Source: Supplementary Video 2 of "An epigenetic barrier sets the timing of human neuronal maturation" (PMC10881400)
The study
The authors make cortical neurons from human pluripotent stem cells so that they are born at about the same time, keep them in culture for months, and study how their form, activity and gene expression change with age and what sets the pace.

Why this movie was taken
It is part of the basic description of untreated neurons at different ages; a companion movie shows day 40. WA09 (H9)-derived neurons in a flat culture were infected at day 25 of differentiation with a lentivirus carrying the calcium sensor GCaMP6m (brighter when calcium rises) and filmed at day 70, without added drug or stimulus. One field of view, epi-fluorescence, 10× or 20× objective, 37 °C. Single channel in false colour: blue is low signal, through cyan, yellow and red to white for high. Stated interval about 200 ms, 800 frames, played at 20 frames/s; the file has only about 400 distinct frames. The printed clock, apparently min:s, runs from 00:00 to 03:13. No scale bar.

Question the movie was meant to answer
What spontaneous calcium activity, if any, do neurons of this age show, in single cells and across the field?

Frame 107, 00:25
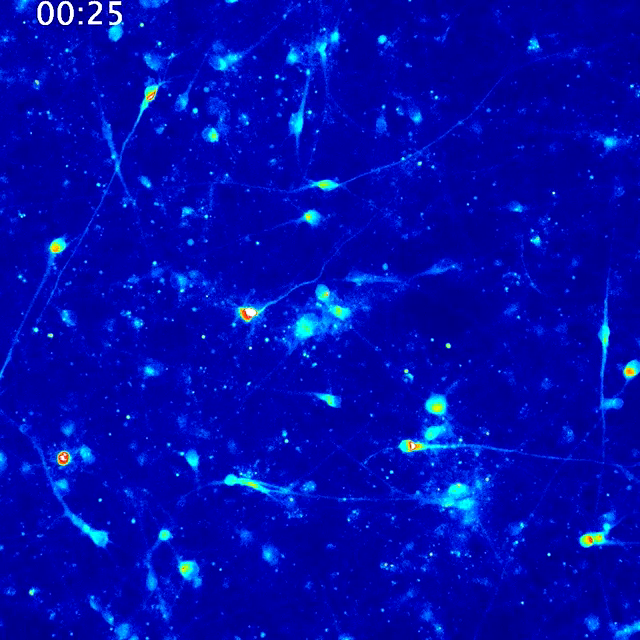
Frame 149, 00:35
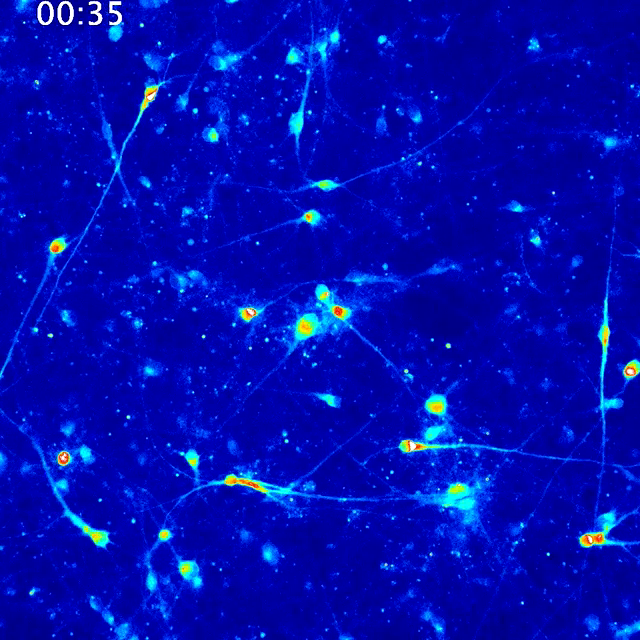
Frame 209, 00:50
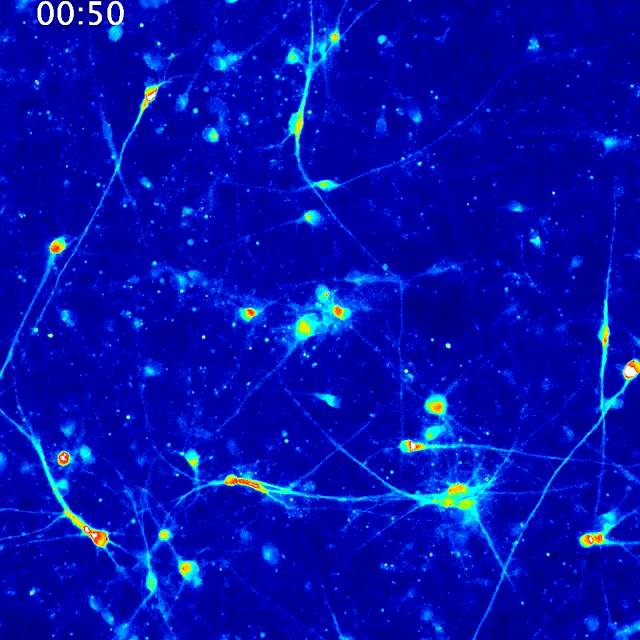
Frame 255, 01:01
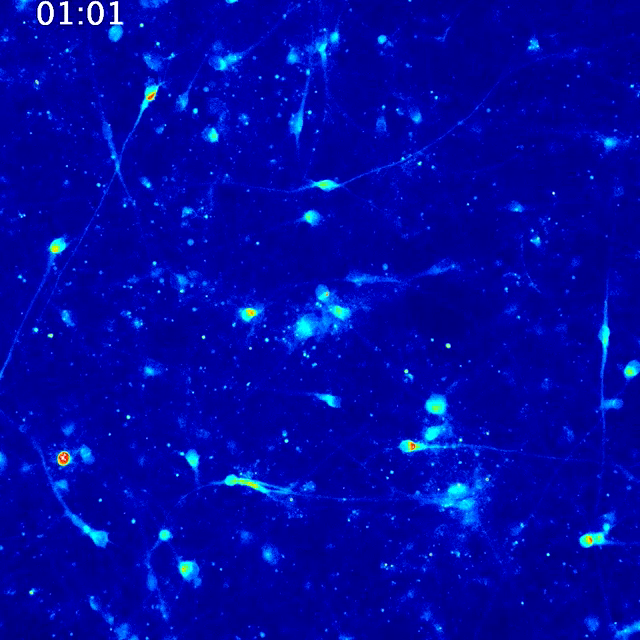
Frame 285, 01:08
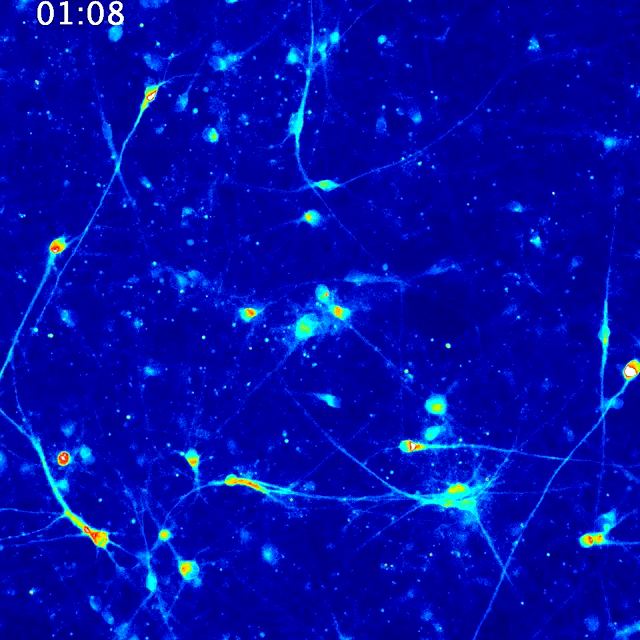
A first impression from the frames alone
One connected neuron fires long after the network burst, then responds weakly to the next burst. Seen: the cell jumps after the shared burst at about 00:23 and stays near saturation for seconds with its neurite lit, while its neighbours empty. Late or renewed rises recur after 00:40, at 02:03 and at 02:55. It responds only weakly at about 00:34, 02:12 and 03:00, and rises slightly ahead of the leaders at 02:18 and 02:53. Inference: a state-dependent cell, with plateau or persistent firing followed by reduced excitability. It could be a different subtype, for example an interneuron or a cell with strong NMDA or persistent inward currents. The strong response at 00:40 from a raised level argues against simple refractoriness.

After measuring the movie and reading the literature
One neuron stays lit after a shared burst
In a culture of human neurons that flash together every six seconds, one neuron once kept its calcium high for about six seconds after the others had gone quiet and a few more times acted out of step, but a special weakening of its next responses could not be shown.

What is missing comes first. There is no voltage, drug or marker information, and only one movie of this age, so cause and cell type are untested. The one part that could be tested here, reduced excitability after a solo episode, came out against the claim.

The culture is dominated by shared calcium bursts, 31 in 193 s. The cell left of the central cluster takes part but is the most variable neuron measured (burst CV 0.71 in its neurite, against 0.09-0.42 in 16 other somata).

The main episode is real. During the burst at 21 s the cell responds ordinarily. Then, while the others are falling, it steps up again at 23.2 s and its neurite stays bright until about 29 s, through a trough and another burst. The soma is clipped white, so I rely on the unclipped neurite. Subtracting matched moments from other cycles leaves one soma with its own dendrites and neurite (z = 11) and no other measured cell raised. Activity lasting late into the interval occurs in 3 of 30 intervals (two episodes) in this cell and in 0 of 510 in 17 others. This was strong once. A smaller solo rise comes at 123-125 s and an early start at 138 s. One other small cell also rises out of step, so that trait is not unique.

The weak response at 34 s is soma saturation; the neurite is ordinary. Responses at 131 and 179 s are small, but the neurite response does not follow the cell's recent activity overall (rho = -0.11). The detrended relation (-0.42, p = 0.04) is matched or exceeded in 4 of 17 neurons that have no such episodes, so it is generic.

The best explanation is a plateau or persistent firing in one neuron near the end of a burst. That it is electrical, and intrinsic rather than driven by an unlabelled cell, is inference; the high-potassium, high-calcium buffer may help. Long solo events also appear in 3 of 4 d40 movies inspected (not cleanly), so this may be an immature habit persisting; that too is inference.

The source paper discusses amplitude, frequency and synchrony only, but Fig. 1k, whose mean matches this movie, contains a pale-blue trace with the same step, dip, second peak and fall. The event is plotted, not discussed. The nearest opened paper shows seconds-long persistent firing in rat cortical pyramidal cells under agonist. What remains new is one drug-free example in one human neuron, without voltage. Patch recording during imaging, with synaptic blockers, would decide.

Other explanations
1. Display or sensor saturation makes the plateau: about 3%. Against: neurite not clipped; Fig. 1k agrees. Saturation does explain the weak soma response at 00:34.

2. Overlapping or out-of-focus second cell: about 4%. Against: one connected soma-dendrite-neurite pattern.

3. Slow clearance, store release or passing stress without firing: about 15%. For: no voltage record; falling baseline. Against: abrupt second step, neurite participation, ordinary decay in most other bursts. The second peak is weak evidence, since it overlaps a network burst.

4. Drive from an unlabelled or out-of-field partner rather than an intrinsic plateau: about 40% within the firing account. No imaged partner rises, but infection is incomplete.

5. Distinct subtype such as an interneuron: about 10%; cannot tell. Some ROIs are lower during the episodes (z to -2.5 and -3.0), but different ones each time. One other small cell is also out of step.

6. Post-episode refractoriness special to this cell: about 10%. For: small responses at 130.6, 144.6, 179.0 s (0.006, 0.014, 0.011). Against: 33.4 s ordinary (0.022), 39.2 s very large (0.086), 161.1 s small (0.010) with no solo episode before it, 137.9 s smallest only because it had already risen; controls in other cells show the same or stronger relation.

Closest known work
Nearest opened: PMC11630621 (passages). Rat prefrontal layer 2/3 pyramidal cells under muscarinic or mGluR activation show plateaus and several seconds of firing outlasting a spike train, TRPC-dependent. Same: seconds-long activity outlasting the trigger in one cortical cell. Differs: slice, patch clamp, evoked train, added agonist. Left as new: only that one untreated human stem-cell-derived neuron shows a calcium signal of this kind at the tail of a spontaneous network burst; voltage basis unknown.

PMC11452489 (opened, passages): cultured cortical neurons; optical Ca2+ transients often reflect plateau depolarisations, and one cell may act independently amid network-synchronised events. Same: culture, spontaneous, single-cell departure. Differs: median half-width 327 ms (OGB1), not seconds.

PMC4166350 (abstract only): dendritic plateaus of several hundred ms and UP states; shorter.

PMC8157065, PMC11300349 (abstracts only): TRPM4 in cortical pyramidal excitability; mechanism candidates only.

PMC6761148 (abstract only): regular synchronous bursting in human iPSC cortical networks; no single-cell persistence in the abstract.

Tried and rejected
- Reduced excitability after solo episodes: not kept. The control in 17 other cells shows equal or stronger negative relations in 4, without episodes.
- Uniqueness of out-of-step behaviour: not kept, because a second cell (x308,y216) shows renewed rises. Uniqueness of sustained late activity among the 18 is kept.
- Local detrended neurite tests -0.33 to -0.34 (p = 0.06-0.08), -0.41 without 20-50 s (p = 0.04): post hoc.
- Interburst interval (rho 0.01, p 0.98) and previous own amplitude (0.21, p 0.28) do not explain the neurite response; network burst size does modestly (0.39, p 0.035).
- Partners recruited or silenced: none consistent across two episodes.
- First onset detector misplaced bursts; replaced. Half-rise lags failed in several cells.
- d40 run-length comparison is confounded by asynchronous slow cells; the Video 3 candidate was not a clean plateau.
- One crop missed the panel.

